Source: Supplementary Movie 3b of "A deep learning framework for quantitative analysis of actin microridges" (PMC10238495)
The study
The authors film microridges, actin-rich protrusions on the apical surface of outer epidermal (periderm) cells, in living zebrafish embryos at about 48 hpf, segment them with a neural network, and measure their shape and dynamics.

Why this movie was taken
It is part of the flow analysis. It shows a square region, about 5.5 µm wide, at the centre of one tracked periderm cell over the yolk, in an anaesthetised Tg(actb1:GFP-utrCH) embryo (GFP-utrophin labels F-actin), with no perturbation. All panels are computed from segmented confocal images. Panel 1: microridge intensity in false colour, with magenta arrows for optic-flow velocity to the next time point. Panel 2: velocity divergence (red positive, net outflow; blue negative, net inflow). Panels 3 and 4: tensile and compressive strain rates. Panels 5 and 6: deviatoric elongation and shrinkage, without local area change. In panels 4 and 6 red is most negative. Strain rates are per minute, axes in µm. The red clock gives each interval, about 0.6 min, from 0.0 to 23.4 min.

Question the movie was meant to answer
How do local flow and strain rates within the microridge pattern vary in space and time?

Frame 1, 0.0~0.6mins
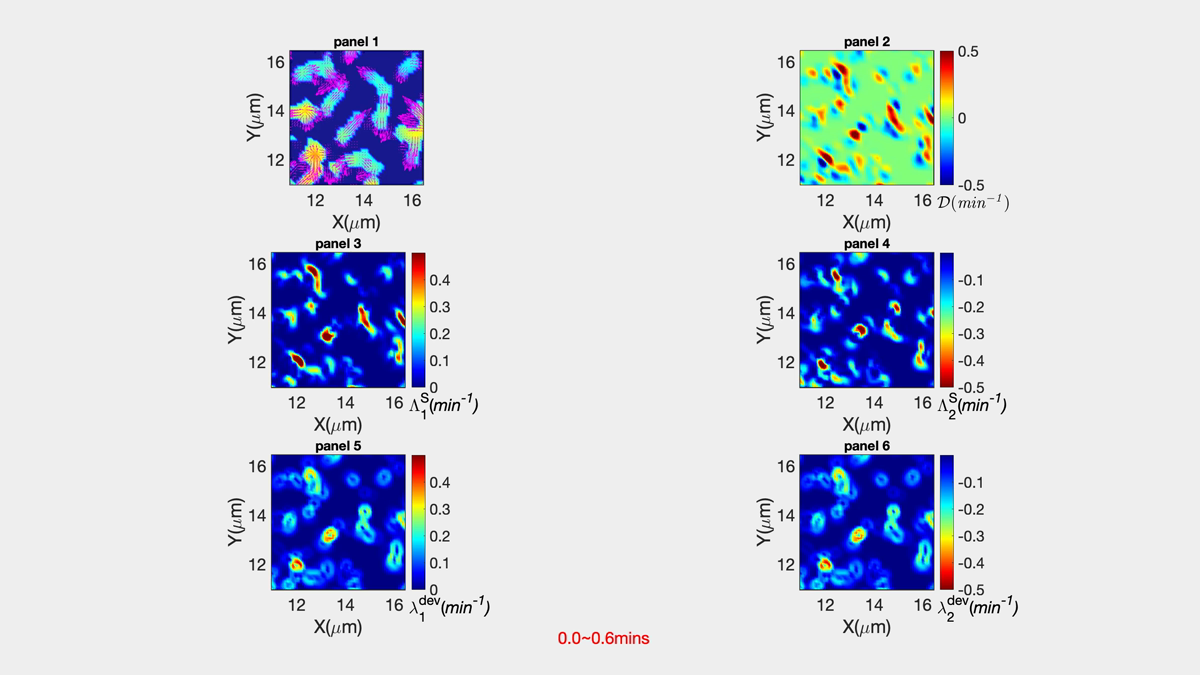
The outermost skin cells of this zebrafish embryo carry microridges, low folds of apical membrane filled with F-actin, which GFP-utrophin reports here. In other zebrafish studies, Arp2/3 is needed to form and maintain them (PMC6704121), keratin filaments stabilise them, and cortical myosin contraction helps their precursors coalesce (PMC7535935). Yet inhibiting myosin II in slightly older larvae left ridge length unchanged, and ridge actin turns over within minutes (PMC4309568). They are thought to help hold mucus on the skin. No perturbation is applied, so the analysis asks how this pattern strains itself from minute to minute.

At the start, the patch holds about ten separate, short, slightly curved ridges, some cut by its edge, with unequal F-actin signal along and between them. The ridges are already active, but unevenly: net outflow lies beside net inflow in spots well under a micrometre wide, several reaching the ±0.5 per minute scale limits, while much of the patch is near zero. Tension and compression peak in many of the same neighbourhoods, so actin apparently spreads in one place while gathering next to it, rather than the whole apex contracting. Strong deviatoric strain, near the centre and lower left, shows shape change as well as area change. Because optic flow is inferred from intensity, local actin assembly or loss could also contribute to these patterns.

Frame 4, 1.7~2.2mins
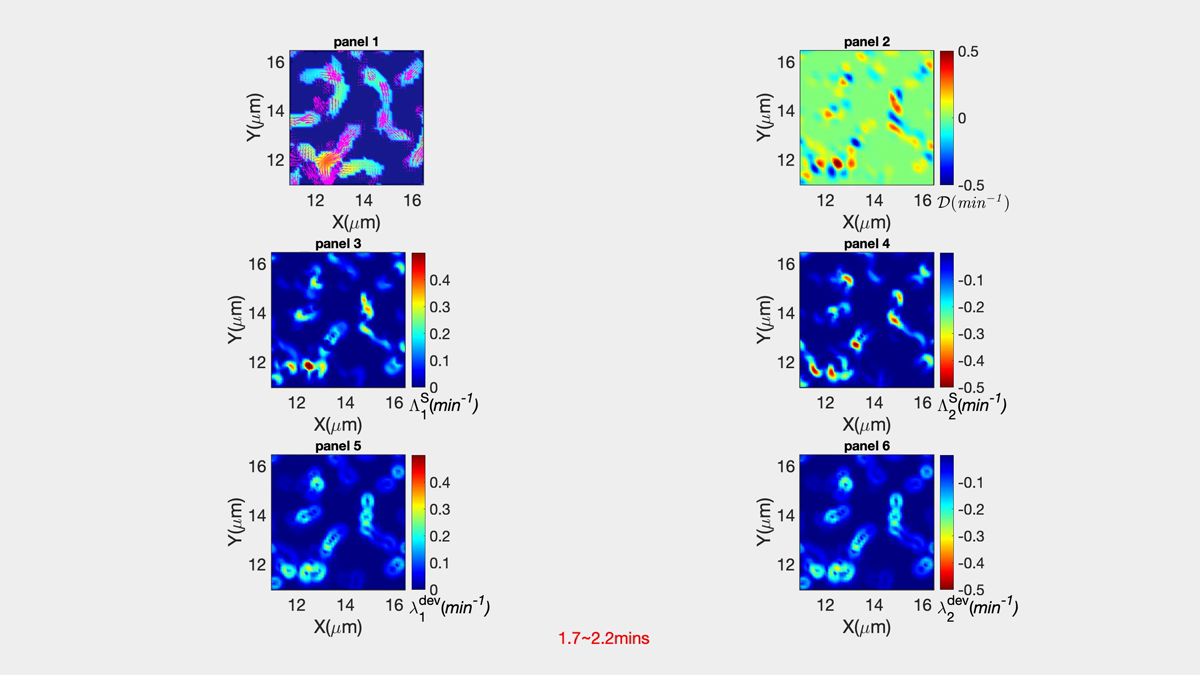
The periderm cell is joining short microridges into longer, branched ones. Two pieces in the upper left of the patch now form one hooked ridge, and the central diagonal ridge has met its lower neighbours at a junction rich in F-actin. The ridge right of centre now runs on into a bent tail. Segmentation can close narrow gaps, so some joins may be provisional.

Strain did not build steadily: it fell almost everywhere at 0.6~1.1 min, then returned first around the new junction and the bend of the hook, and later along the ridge right of centre. Compression near −0.4 to −0.5 per minute sits beside tension there, with the strongest outflow in the lower left, so the joined ridges keep remodelling. Deviatoric strain is weaker than at the start. Intermittent actomyosin pulling, plus actin assembly bridging ridge ends, would probably explain this, but myosin is not imaged and one dip does not establish a rhythm.

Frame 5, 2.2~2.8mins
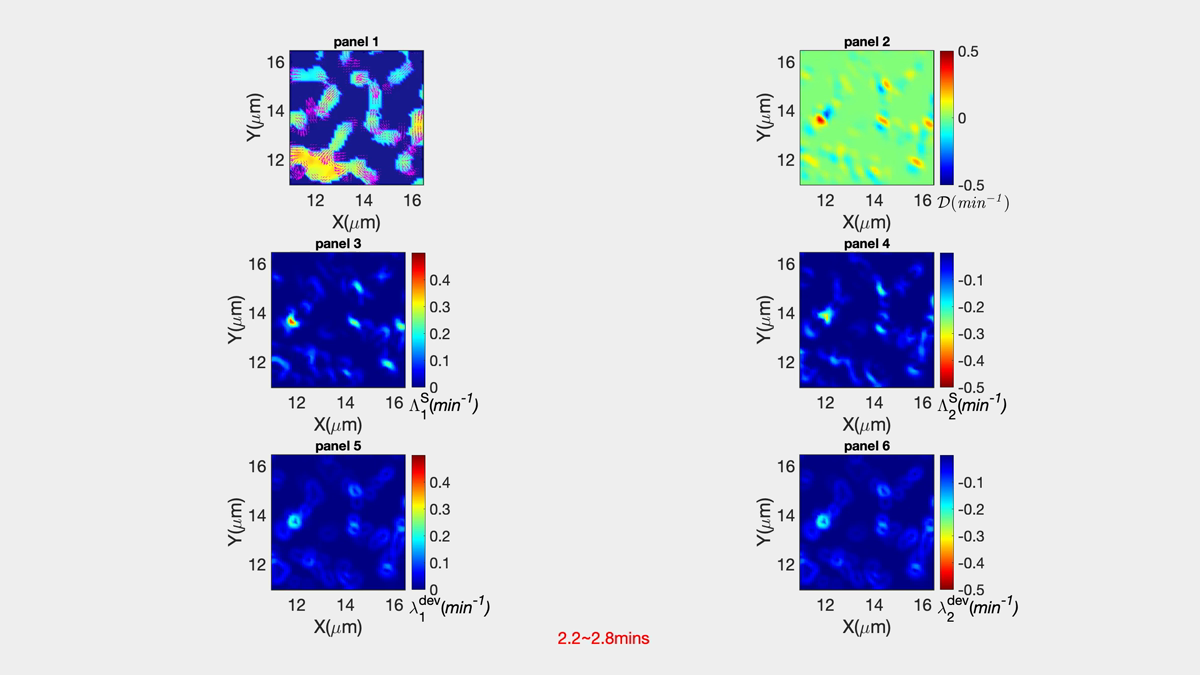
The periderm cell's apex has gone quiet again: a second lull, about 1.7 min after the first. Around the lower-left junction, tension and compression have dropped from near the scale limits to about 0.15 per minute or less. Ridge F-actin there now forms a broad, fairly even, bright block, where a smaller hot spot sat within separate arms, as expected if the strong outflow of the last interval spread or recruited actin along the merging ridges before the region settled.

The main active site has moved to where the lower end of the hooked ridge meets its left-hand neighbour. Outflow near 0.4 per minute lies beside weaker inflow there, probably actin redistributing as the two connect, with modest deviatoric strain. Smaller spots persist on the ridge right of centre and near the right edge.

Two lulls fit intermittent, local cortical contractions better than steady pulling, but with myosin unseen, the interval is too short to call periodic, and frame-to-frame variation in the flow estimate could contribute.

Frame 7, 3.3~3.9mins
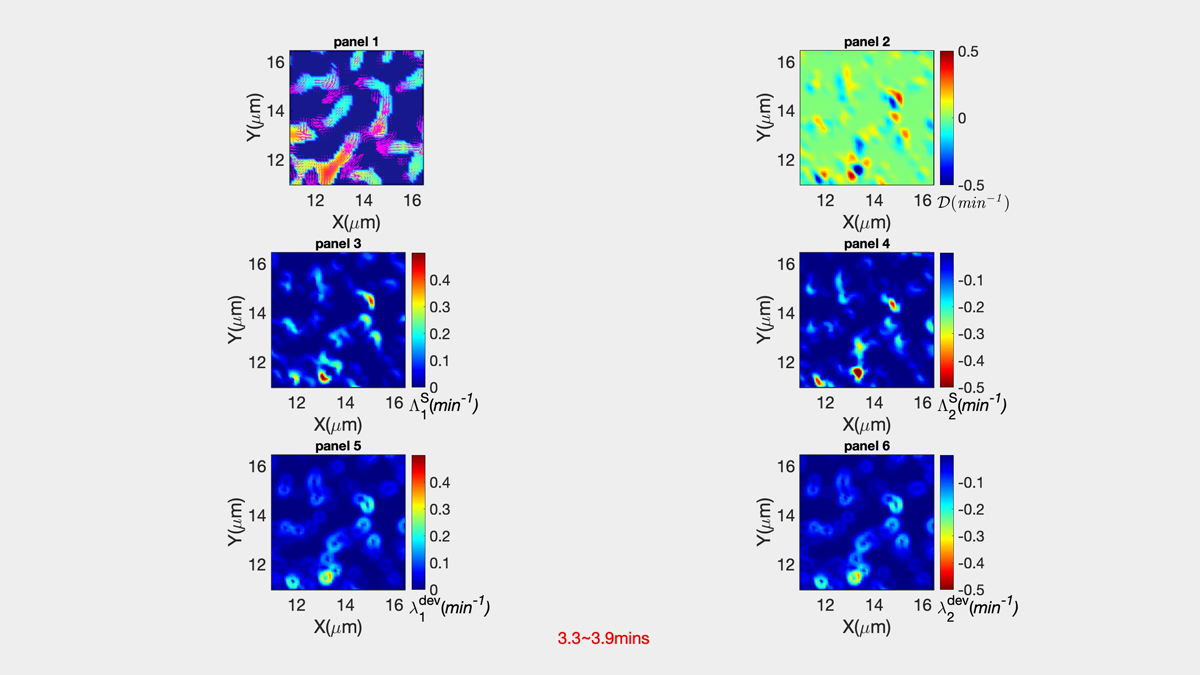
The periderm cell has resumed strong local remodelling, ending the lull after one interval. Strain first revived widely at 2.8~3.3 min, including near the top and right edges, then concentrated along the ridge right of centre and the lower-left junction with its diagonal arm. At the junction, outflow and inflow lie side by side and compression reaches about −0.5 per minute; deviatoric strain near 0.3 shows that this ridge is also changing shape.

The broad actin block there has narrowed into a brighter, branched ridge running up into the diagonal arm. Actin was probably drawn or compacted into the ridge, perhaps by cortical myosin pulling, though local assembly could also raise the signal.

Elsewhere, connections are being lost: the hooked ridge is again two pieces, its left-hand neighbour stands apart, and the bent tail looks separated from the ridge right of centre. My earlier reading of lasting joins there was too strong; those links were transient or bridged by segmentation.

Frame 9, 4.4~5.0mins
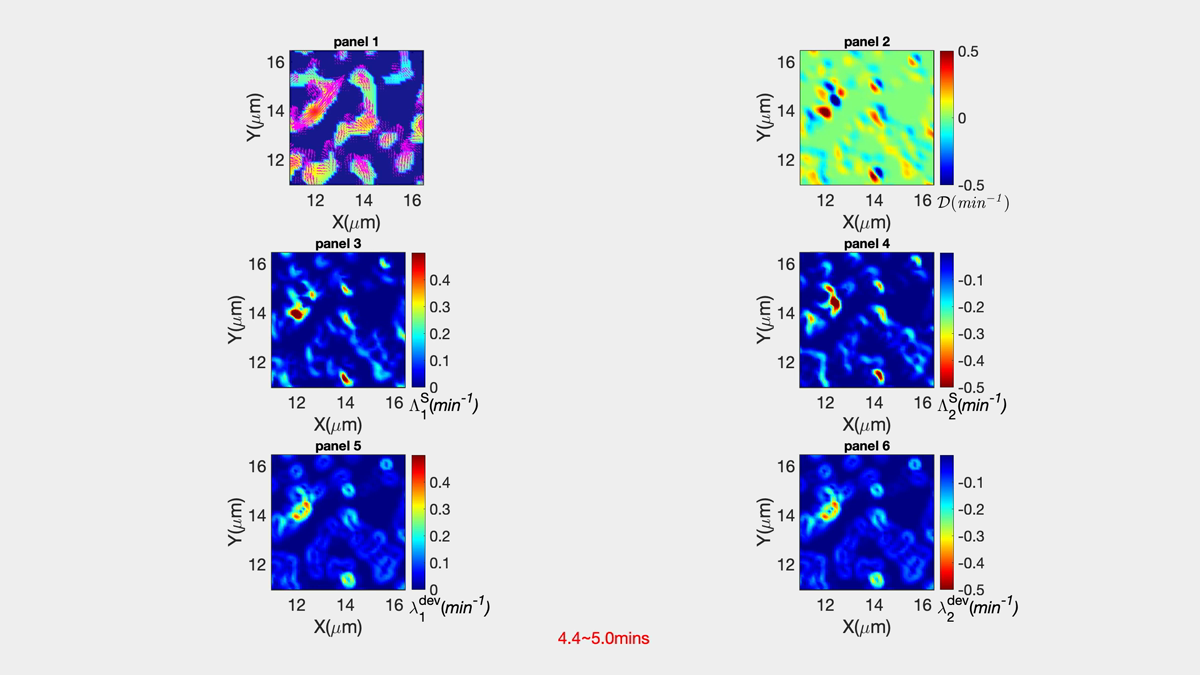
The periderm cell has shifted its main remodelling from the lower-left junction to the upper left of the patch. At 3.9~4.4 min, compression ran as a narrow band along the ridge right of centre while the lower-left and right edges were also active. Now outflow of about 0.5 per minute sits at the lower end of the upper-left diagonal ridge, directly beside strong inflow and compression. F-actin signal there has risen and the ridge has broadened, apparently meeting its upper neighbour. Deviatoric strain near 0.3–0.4 shows it is being reshaped too. Local actin recruitment or assembly as ridges fuse, perhaps with myosin pulling, would fit.

The branched lower-left ridge has lost its diagonal arm, while the ridge right of centre now curls toward where the arm's tip lay. The arm may have swapped partners, again suggesting temporary connections.

Several ridges also moved leftward together by roughly half to one micrometre, so the apex or embryo probably drifted; uniform drift alone adds no strain.

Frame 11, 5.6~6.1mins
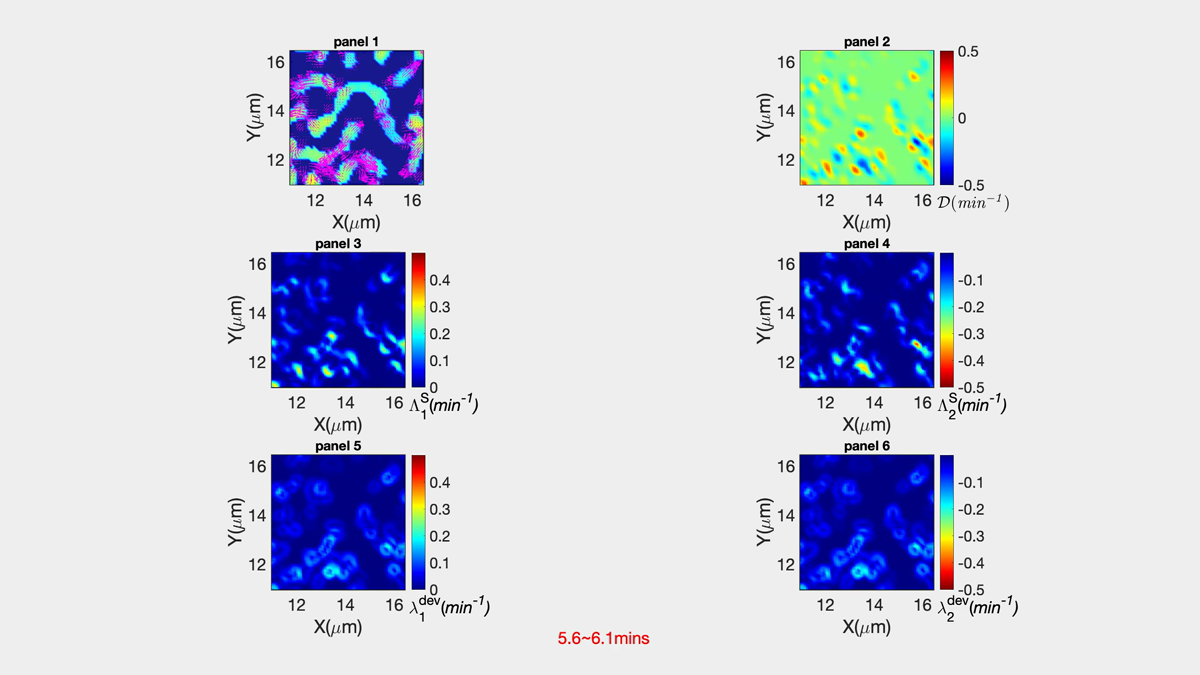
The periderm cell probably does not make the sudden rearrangement this image suggests. A long, slender arch with even, moderate F-actin signal replaces the familiar layout across the middle of the patch, and ridges over the whole apex change at the same moment. Once aligned, the cell's pattern matches the 5.0 min image only weakly (correlation about 0.3, against about 0.8 for earlier successive images), yet by 6.1 min it matches the 5.0 min image at 0.8 again. Ridges in other zebrafish larvae do bend, merge and break over minutes (PMC4309568), but actin turnover or sliding could hardly swap a cell-wide pattern and restore it in two 0.6 min steps. The arch is probably a genuine state of this cell, but its image appears to be out of time order.

The strain maps for 5.0~5.6 min and for this interval therefore probably compare unlike layouts. They show near-limit outflow and compression in the upper left, then weaker, scattered values with compression around −0.4 per minute near the right edge. That sequence cannot be read as a burst followed by cortical relaxation. The strong remodelling of the upper-left ridge at 4.4~5.0 min, between well-matched images, still stands.

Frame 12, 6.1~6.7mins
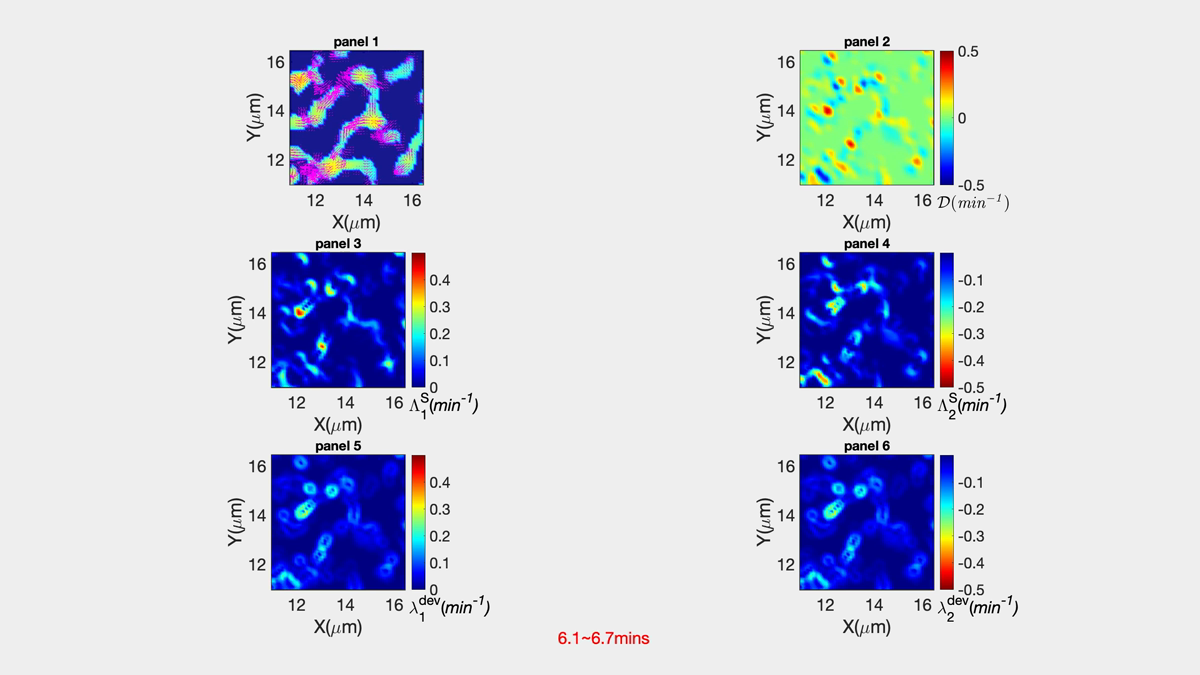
The periderm cell resumes from the ridge layout it had at 5.0 min, and its upper-left diagonal ridge is again a main straining site, as at 4.4~5.0 min. Outflow and tension near 0.4 per minute sit on that ridge beside inflow, compression reaches about −0.3, and deviatoric strain near 0.25 shows reshaping. A second site, at the lower-left corner, has inflow and compression near −0.4, so actin may be gathering there.

The ridge right of centre keeps the curled arm it already had at 4.4~5.0 min, with an F-actin-rich bend where the two meet. The arm has now apparently reached the lower ridges through a thin neck, making one branched system, although segmentation could bridge such a gap. The bend strains little in this interval despite its strong signal, so a rich junction can persist without strong local pulling, perhaps through actin assembly that keeps pace with loss.

Because this layout follows directly from the 5.0 min image, no arch had to break down to produce it.

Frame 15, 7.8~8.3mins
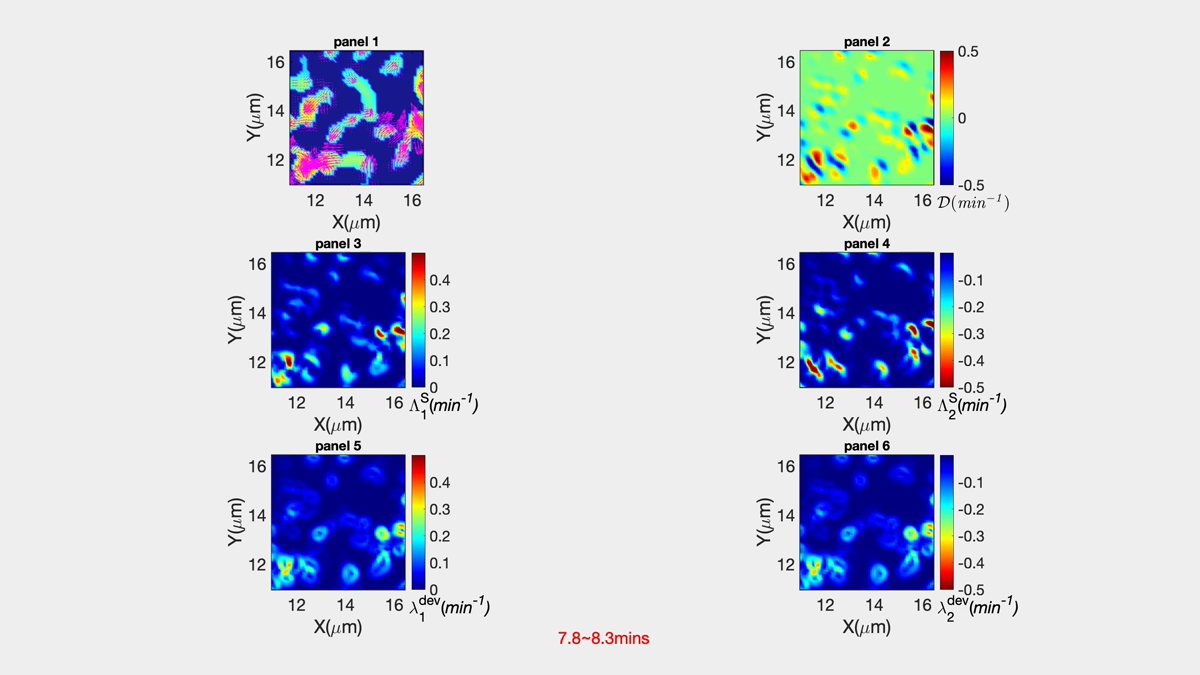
The periderm cell has split its apex into a quiet upper half and two strongly remodelling zones, the lower-left ridge and the right edge. The lower-left corner was already straining hard, with compression of about −0.45 to −0.5 per minute in both preceding intervals, whereas the right edge built up from about −0.3 to −0.5. Outflow and inflow now lie side by side in both zones, with deviatoric strain around 0.3. The whole apex also moved sideways by about 0.5 µm during this interval, so part of these paired signals may be displacement rather than deformation.

F-actin signal in the lower-left ridges rose by about half at 7.2 min, against about 30% for all ridges in the patch. Strong strain there came before this rise as well as after it, so the record does not show filaments simply accumulating first and being pulled on later.

The lower-left corner has stayed active for four intervals, so some sites are sustained rather than brief.

The ridge right of centre keeps its curled arm, but the F-actin-rich bend between them has thinned to a narrow neck. Compression reached about −0.35 there at 6.7~7.2 min, so local pulling may have helped thin it.

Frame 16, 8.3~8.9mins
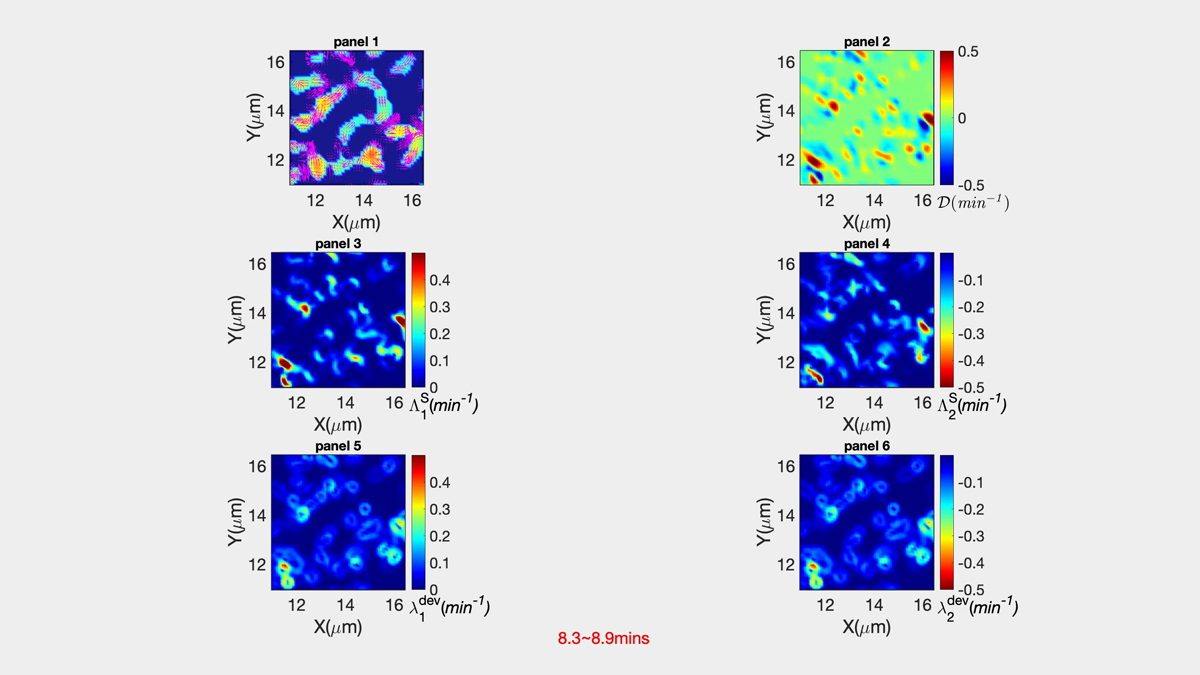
The periderm cell spreads its remodelling back across the upper half of the patch, while two strong sites persist. The lower-left corner and right edge still pair outflow with inflow and reach about −0.5 per minute in compression, so the corner has now been active for five intervals. The whole apex moved by only about 0.1 µm this time, so these signals are harder to explain as shared displacement. Elsewhere in those zones strain has eased, including the second compression site along the lower-left ridge.

That ridge's F-actin has redistributed: a broad band with its brightest signal at the left end now has two rich ends, joined by a thin, dimmer neck. The right end brightened where local compression had just reached about −0.35, consistent with actin being gathered there, although assembly at that end and loss from the neck would also fit.

In the upper left, the diagonal ridge has lengthened, with outflow near 0.5 at its lower part and modest compression along it, so it is being extended or redistributing its actin. The ridge right of centre and its curled arm keep their shapes, and no secure join links them to the diagonal ridge.

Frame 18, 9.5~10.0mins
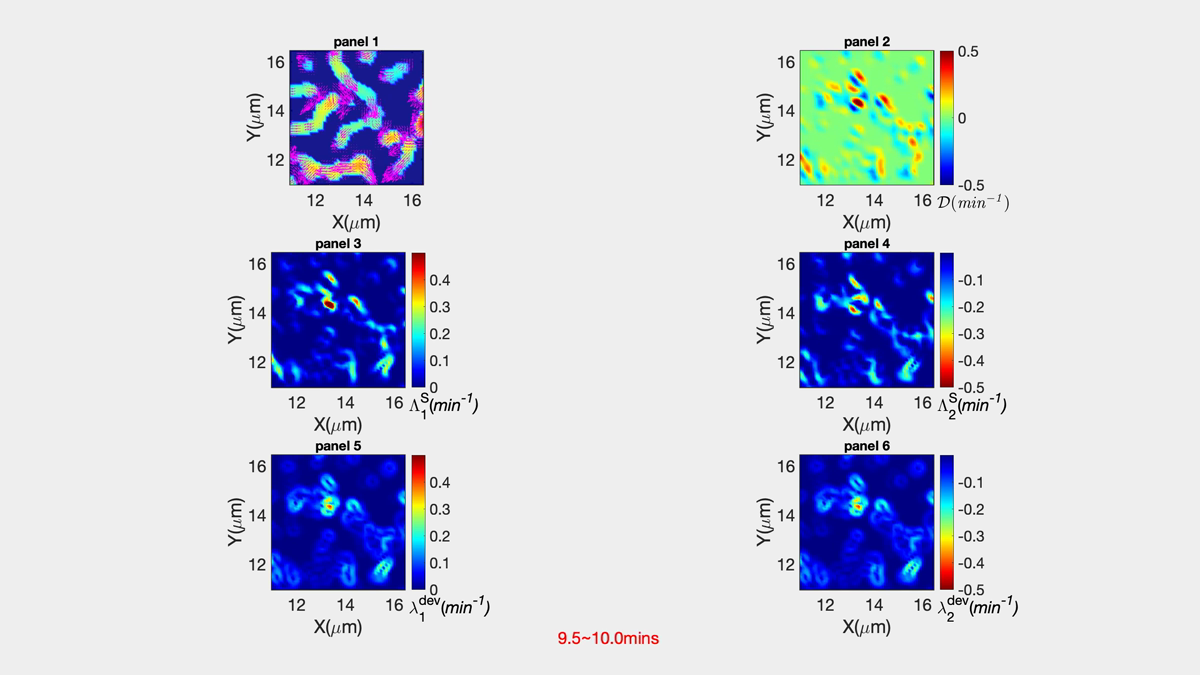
The periderm cell has rejoined short ridges into longer ones and moved its strongest remodelling to the upper centre. At 8.9~9.5 min, compression near −0.5 per minute hit the F-actin-rich right end of the lower-left ridge, the ridge right of centre and the right edge, while the whole apex shifted by about 0.55 µm, which could have contributed to these signals. The lower-left ridge, then split into blocks, has become one broad bar with a refilled middle, and its strain has fallen to about 0.2. Its actin probably spread or assembled across the gap as local pulling eased. The corner, too, has weakened after its five strong intervals.

The ridge right of centre now runs to the patch's top edge, having apparently joined a short piece that lay just above it, and it again meets its curled arm below. The common shift brought that region further into the patch, but the gap itself has closed. The upper-left diagonal ridge shows no secure join. Between it and the lengthened ridge, however, outflow and inflow reach ±0.5, with compression and deviatoric strain near 0.4 in magnitude, so they may be starting to connect, or competing for actin. A weaker compression band continues toward the lower right edge, suggesting linked ridges may strain together.

